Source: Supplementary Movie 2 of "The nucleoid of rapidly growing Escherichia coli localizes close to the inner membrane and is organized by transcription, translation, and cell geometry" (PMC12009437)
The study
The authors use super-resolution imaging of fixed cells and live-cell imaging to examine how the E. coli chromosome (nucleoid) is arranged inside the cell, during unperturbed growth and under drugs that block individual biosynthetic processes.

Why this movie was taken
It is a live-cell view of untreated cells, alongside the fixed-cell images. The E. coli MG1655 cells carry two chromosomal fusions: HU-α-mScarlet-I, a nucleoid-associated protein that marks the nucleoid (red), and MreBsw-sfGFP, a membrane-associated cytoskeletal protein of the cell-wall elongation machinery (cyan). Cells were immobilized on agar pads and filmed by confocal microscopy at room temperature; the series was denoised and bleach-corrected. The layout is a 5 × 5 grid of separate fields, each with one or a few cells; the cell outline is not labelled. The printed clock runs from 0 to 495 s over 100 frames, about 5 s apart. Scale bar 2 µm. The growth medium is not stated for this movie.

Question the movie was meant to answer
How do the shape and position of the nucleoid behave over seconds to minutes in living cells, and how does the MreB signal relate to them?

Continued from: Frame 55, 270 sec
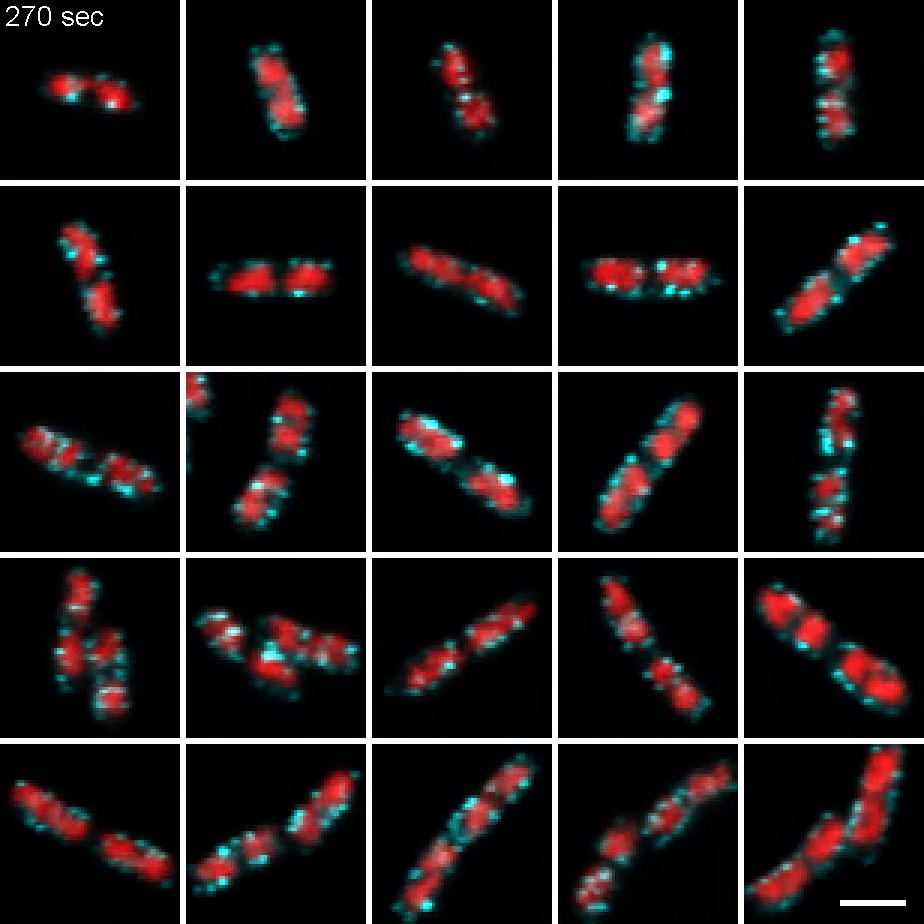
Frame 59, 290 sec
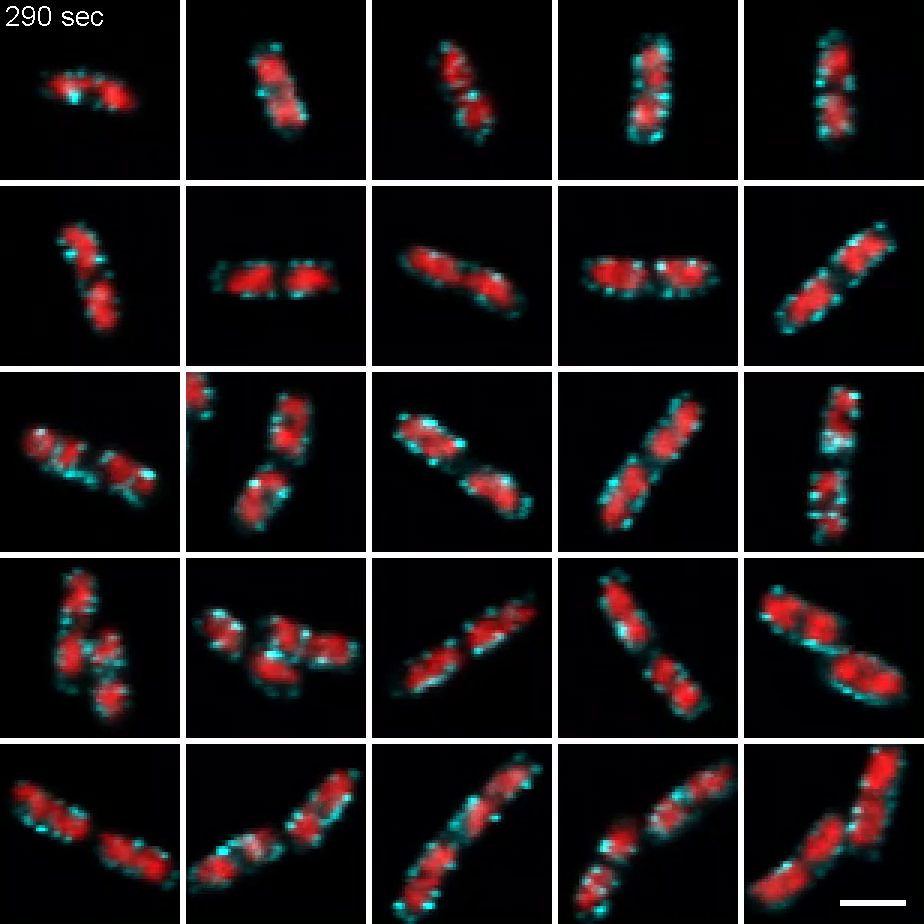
One pair of cell halves, until now aligned end to end across a DNA-free midcell, abruptly pivots at the junction. The halves are still nearly collinear at 280 seconds, begin to kink by 285, and by 290 lie offset with their facing ends sliding past each other. Each half turns as a unit by some 10 to 15 degrees in the same sense, carrying its own nucleoid, and their centres come about 0.3 µm closer, with no HU-α signal bridging them. This is movement of cell bodies rather than chromosome segregation.

Probably these are daughters whose septum was already complete. Their nucleoids had drifted about 0.1 µm further apart since the start, so growth of an aligned pair held by the pad could have stored compression until the weakening junction gave way. In other work, growth combined with adhesion at the poles builds such tension and drives daughter rearrangement (PMC5856753), and nearly all E. coli daughters slide side by side on agar after their first division (PMC2818839). Without an outline marker, full separation is unconfirmed, and a mechanical shift on the pad is possible. The lobes in the lower nucleoid look more joined, perhaps because the cell also rolled.

Elsewhere, nucleoids show no sudden displacement while MreB keeps redistributing. The bright flank accumulation beside a sister nucleoid weakens by 290 seconds, and the adjacent DNA does not visibly respond.

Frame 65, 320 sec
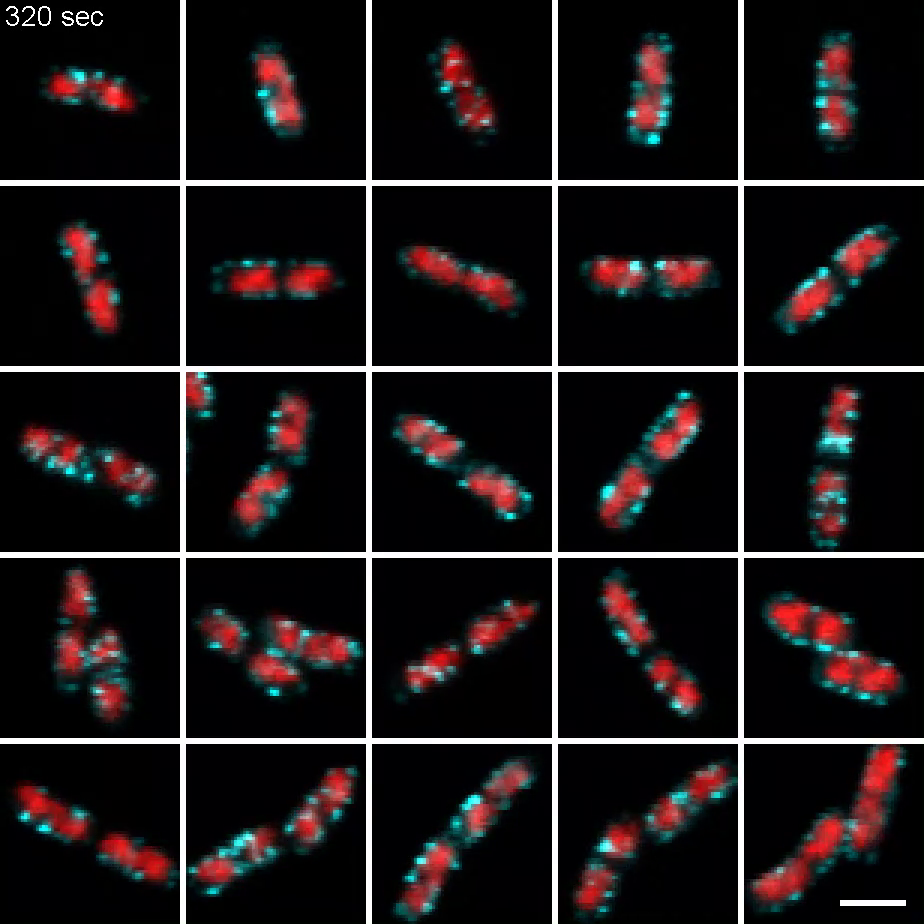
The pivoted cell halves continue to slide past each other, quickly until about 300 seconds and then only slightly, so their facing ends now overlap side by side. Their centres, about 3 µm apart before the pivot, are now about 2.2 µm apart and the halves lie nearly parallel. Such a burst followed by slowing fits stored stress released at a weakening division junction, with the halves then settling against the pad and each other; a passive mechanical slip remains possible. Each nucleoid travels with its own half. The one that looked more joined at 290 seconds shows two lobes again by about 300, so its lobes had not fused, and cell roll or tilt is the likelier cause.

Elsewhere, the nucleoids keep their arrangement. In one long cell, MreB condenses into a thick transverse band at the midcell-facing end of the upper nucleoid, overlapping the edge of the DNA. The band lies about half a micrometre from the centre of the DNA-free gap, which itself holds little MreB. MreB can join the division site in other work, but this position argues for filaments gathered on the cylinder or near a newly forming pole instead. In another cell, a bright MreB patch persists at a gap between DNA lobes, while the sister nucleoid again resolves into two lobes, probably through a focus change.

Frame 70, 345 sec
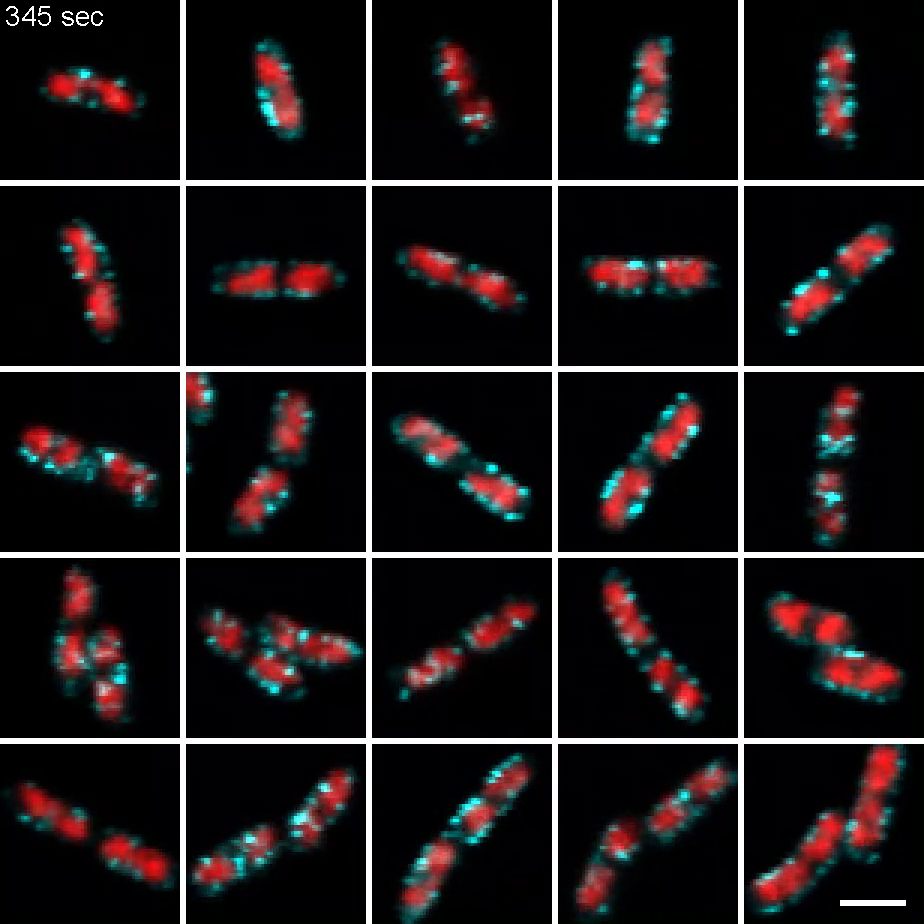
The pivoted cell halves have come to rest, staying side by side with little further sliding over 25 seconds, so the release looks like a single burst that spent its stress rather than continuous separation. MreB builds up along the lower half's flank, facing its partner, and forms a bright streak by 345 seconds. This could be filaments gathering at the wall, or two adjacent envelopes contributing signal.

Elsewhere, MreB turns over around nucleoids that keep their places. One long cell gains a second bright patch across from an older one from about 330 seconds, without the DNA between them shifting; circumferential filaments cut at both cell edges could produce such a pair. In another, the band at the midcell-facing end of the upper nucleoid stays but breaks into patches, still off the centre of the DNA-free gap, while a transverse accumulation appears between the lower nucleoid's lobes from about 335 seconds. Their gap existed before it, so this MreB did not create the gap.

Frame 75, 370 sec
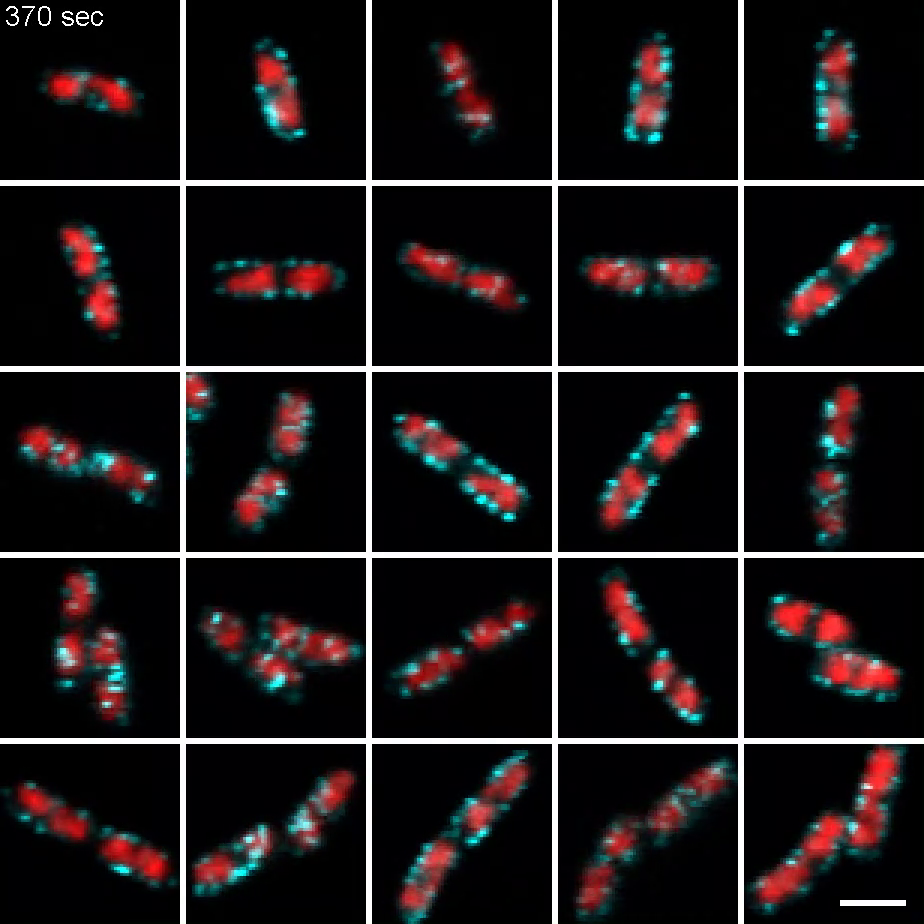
MreB keeps dispersing and reassembling while the nucleoids hold their lobes. Slow separation continues underneath: since the start, sister nucleoids have moved about 5 percent further apart in a typical cell, with no step at any of these MreB changes. Between the pivoted halves, the bright streak weakens from 355 seconds and is largely gone by 365, although the halves stay side by side. Two adjacent envelopes adding their signal would have persisted, so a transient gathering of filaments is the better explanation; a small focus change could have helped remove it. By 370 seconds faint new patches lie over the lower half's DNA, close to that flank.

In one long cell, the accumulation between the lower nucleoid's lobes breaks up by about 355 seconds, leaving fine, weaker bands over the DNA. The lobes neither merge nor close up, so that MreB was not needed to keep them apart. The band at the midcell-facing end of the upper nucleoid condenses into a compact patch toward one side by 365 seconds. In another cell, the paired bright patches spread into rows along both flanks, with the DNA between them still in place.

Elsewhere, HU-α dims as thin MreB bands appear over a curved cell's nucleoids from about 365 seconds, again probably a shift toward the membrane.

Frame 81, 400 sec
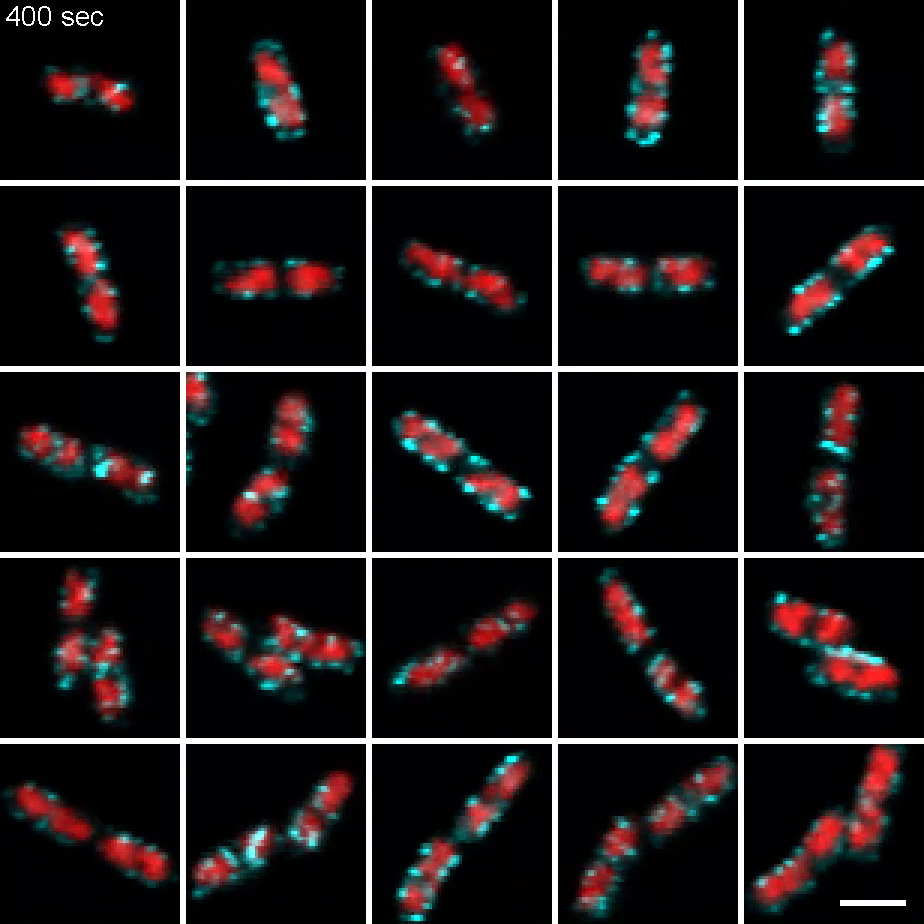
MreB gathers again on the lower pivoted half, starting as patches over the edge of its DNA from about 370 seconds, concentrating along the flank that faces its partner by 385, and forming a long, bright streak by 395 to 400. Both halves and their nucleoids stay in place. The streak runs on along the lower half's flank beyond the end of the upper half, so two adjacent envelopes adding their signal cannot account for all of it. The move from over the DNA to the edge is what filaments travelling around the circumference would show, though a slight roll of the cell could look the same.

In one long cell, the compact patch at the midcell-facing end of the upper nucleoid becomes a short band across the cell by about 385 to 390 seconds and persists. It now sits just beyond the DNA's edge but still about 0.4 µm short of the centre of the DNA-free gap. MreB therefore returns repeatedly to this nucleoid end, without marking the middle of the gap where a septum would be expected.

Another cell changes in one half only: MreB flanking the lower nucleoid gives way to transverse bands over dimmer, patchier HU-α, while the upper nucleoid stays smooth. Local tilt probably explains this better than DNA fragmentation.

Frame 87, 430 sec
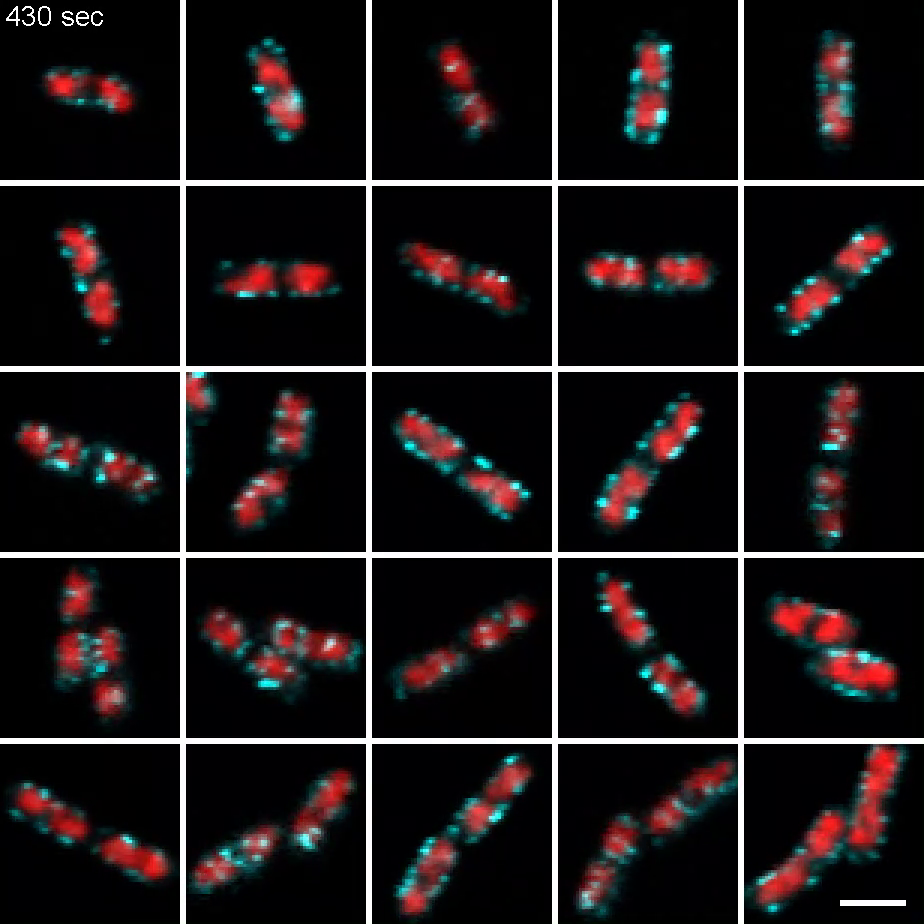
MreB disperses from the contact between the pivoted halves while their nucleoids stay put. The streak is brightest around 405 seconds and then shrinks steadily, leaving by 430 two short patches on the lower half's flank, one at the contact and one further along. HU-α stays bright and clearly lobed in both halves throughout, so a focus change explains this loss poorly; transient filament recruitment, lasting about a minute, looks likelier.

In the cell whose lower nucleoid alone had turned patchy, that nucleoid resolves again into denser lobes by 430 seconds as MreB returns to its flanks. Such reversibility supports local tilt over DNA fragmentation. In another long cell, the MreB band at the midcell-facing end of the upper nucleoid shrinks to a short bar without dispersing fully. Elsewhere, a bright accumulation at a midcell-facing nucleoid end fades by 430 seconds and the DNA does not visibly advance or retreat, again showing that nucleoid position outlasts individual MreB gatherings.

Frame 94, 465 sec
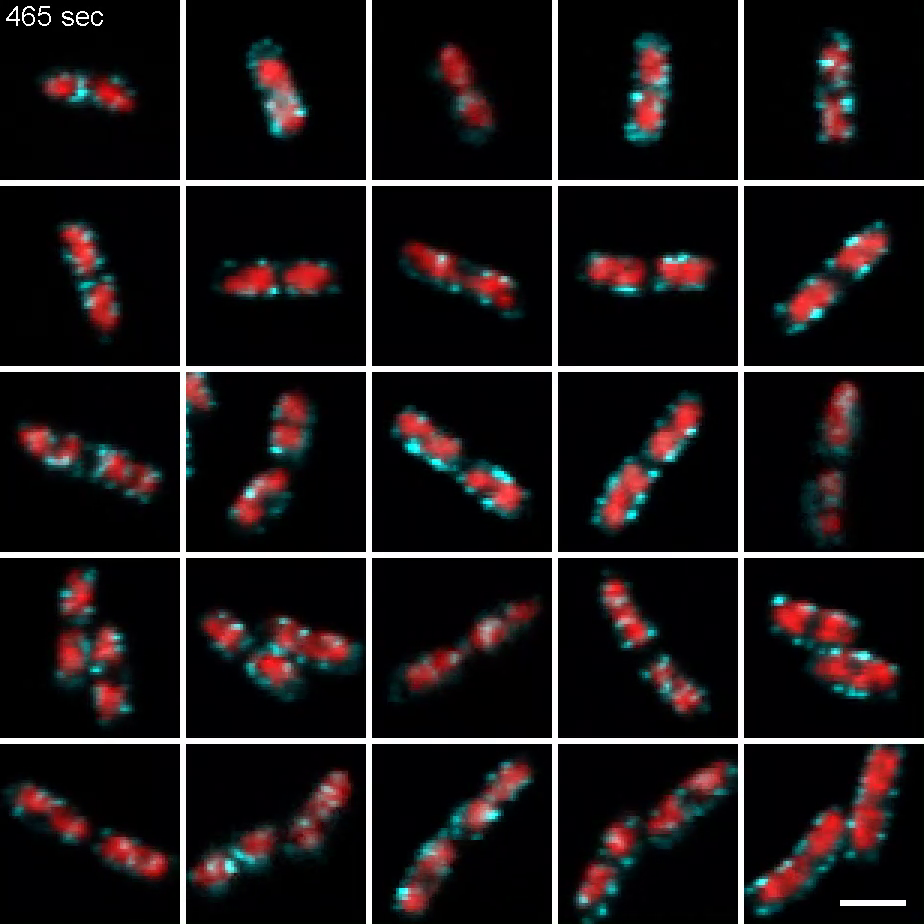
In one long cell, the MreB band at the midcell-facing end of the upper nucleoid is lost between about 435 and 440 seconds. By 450 both markers dim, and by 455 to 465 a faint MreB haze lies along one side of the lower DNA. Defocus or cell tilt explains this joint dimming and offset better than HU-α release or sideways chromosome movement. The band faded before the strongest dimming, so turnover may have begun the loss.

The smallest cell shows the reverse: MreB gathers in the DNA-poor gap between its lobes by about 455 seconds and stays. The gap was already open, and its lobes had drifted about 0.1 µm apart before this gathering, so MreB did not start that separation and is followed by little further widening. Another cell builds a bright MreB row along one nucleoid's flank without moving the DNA.

Between the pivoted halves, a compact MreB patch persists on the lower flank while both halves stay put. In another long cell, flank patches give way to MreB over patchier DNA by 465 seconds, probably as focus nears the membrane; sister nucleoids stay well apart.

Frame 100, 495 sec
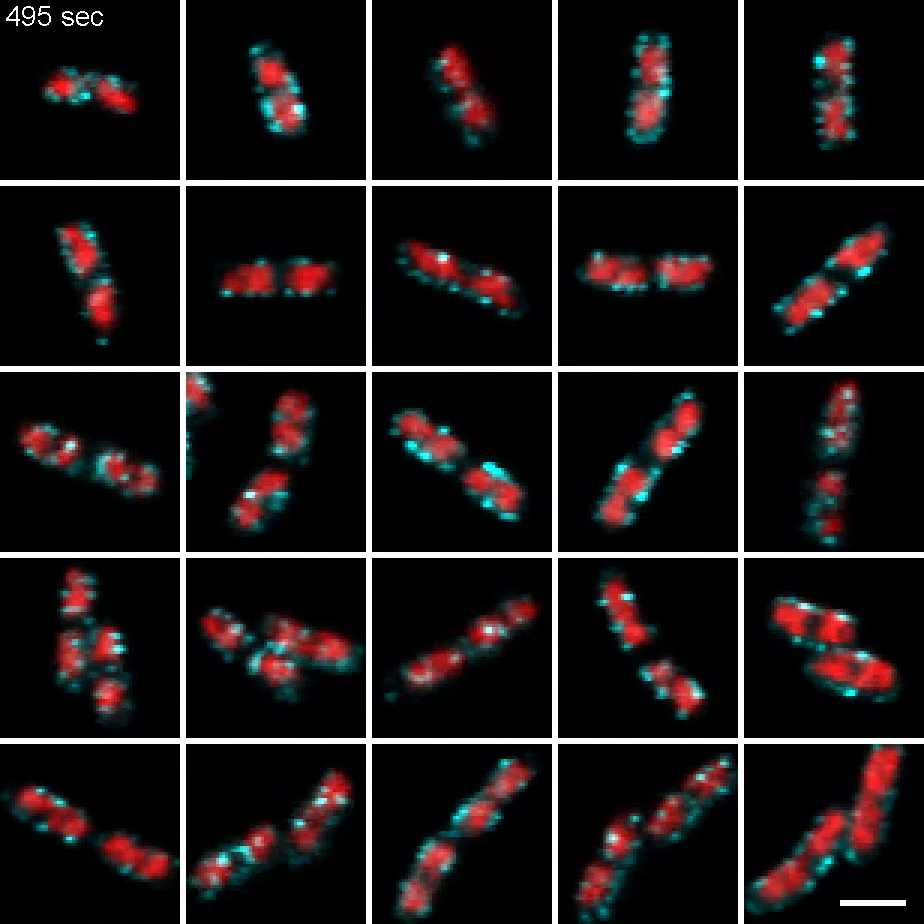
The chromosomes end the eight minutes with the same lobes and clear midcells, while MreB around them has turned over many times. They have not stayed still, however: sister nucleoids are further apart than at the start in 18 of 21 measurable cells, typically by 0.15 µm or 8 percent and by up to about 0.4 µm, and each nucleoid is also slightly longer. This steady rate, near 1 percent per minute, fits segregation in growing cells and ignores the comings and goings of MreB patches.

In the cell whose DNA looked patchy at 465 seconds, the nucleoids become denser again from about 480 seconds as MreB returns to their sides and outer pole, supporting a focus shift over fragmentation. The dimmed long cell alternates between MreB haze and sharper patches, then partly recovers by 495, which also favours defocus or tilt over HU-α loss.

The smallest cell's MreB cluster breaks into smaller patches by 495 seconds, yet its interlobe gap stays open. A bright flank row fades in one cell and persists in another, with no visible DNA displacement in either. The pivoted halves remain side by side.

Individual MreB gatherings therefore do not visibly set nucleoid position over seconds to minutes. The movie cannot exclude slower influence or shared outward anchoring, because neither MreB nor transertion was perturbed here.

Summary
Each E. coli cell keeps its DNA as a compact, lobed nucleoid, while MreB filaments on the inner membrane guide wall synthesis. At 0 s, cells range from short ones with bilobed DNA to long ones whose sister nucleoids flank a DNA-poor midcell. Over 495 s, lobes and open midcells persist, but sister nucleoids slowly move apart, typically by 8 percent (0.15 µm) and by up to about 0.4 µm, as expected in growing cells. MreB patches appear, move and fade within seconds to tens of seconds. HU-α becomes patchy or dim in several cells as MreB bands appear over the DNA (around 160, 220, 370 and 450–465 s). Most recover at least partly, so focus or tilt explains this better than chromosome fragmentation. MreB gathers beside nucleoids, at their ends and across interlobe gaps (for example 240–270 and 335–355 s) without visible DNA displacement. One pair of cell halves pivots abruptly at 285–290 s, slides until about 320 s, then rests side by side; another pair, already kinked at 0 s, slides more gently over the first minute. Each half carries its nucleoid, probably as daughters finishing separation, though a mechanical slip is possible.

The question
Partly. Over seconds to tens of seconds, nucleoids hold their cell-scale shape and position: the HU-α pattern is about 95 percent correlated after 30 s, when the MreB pattern has fallen to about 0.5. Over eight minutes the lobes remain, but sisters drift apart at about 1 percent per minute in 18 of 21 measurable cells, and the sliding pairs move because their cell bodies move. Local HU-α density fluctuates, but focus drift prevents a clear measure of real chromatin motion. MreB mostly lines the flanks and crosses nucleoids in projection when the section probably nears the membrane. Its turnover is probably mostly real filament dynamics: in the study's companion movie under the drug MP265, the MreB pattern stays far more constant (correlation about 0.85 after 30 s). MreB gatherings come and go (240–290 and 335–370 s) without visibly shifting DNA, so individual patches do not set nucleoid position on this timescale. Slower influence, contacts below resolution and transertion remain untested, because nothing was perturbed here and no cell outline was labelled.

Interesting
First, the pivot at 285–300 s is a burst followed by rest. Daughters of E. coli commonly slide side by side on agar (PMC2818839), and growth against polar adhesion can store the tension (PMC5856753); wall-cleaving enzymes weakening the junction could set the moment. I am fairly sure of the motion, but not its cause. Faster imaging with membrane and septal labels, amidase mutants and less adhesive pads would test this.

Second, some nucleoids have a lasting DNA-poor centre or interlobe gap; one ring-like nucleoid at 0 s looks two-lobed by 270 s. This could reflect paired chromosome arms, partly replicated sisters or ribosome-rich space; in other work, polysomes accumulating at mid-nucleoid accompany its splitting and help move sisters apart (PMC12187137). The gaps are convincing, their origin is not. Three-dimensional super-resolution with origin, terminus and ribosome markers would help.

Third, HU-α looks patchy where MreB bands overlie it (270, 370 s). The nucleoid's edge may send irregular extensions toward the membrane, perhaps through transertion, but thin optical sampling and denoising could produce this too. My confidence is low. Raw z-stacks, an independent DNA stain, and blocking transcription or translation would test it.

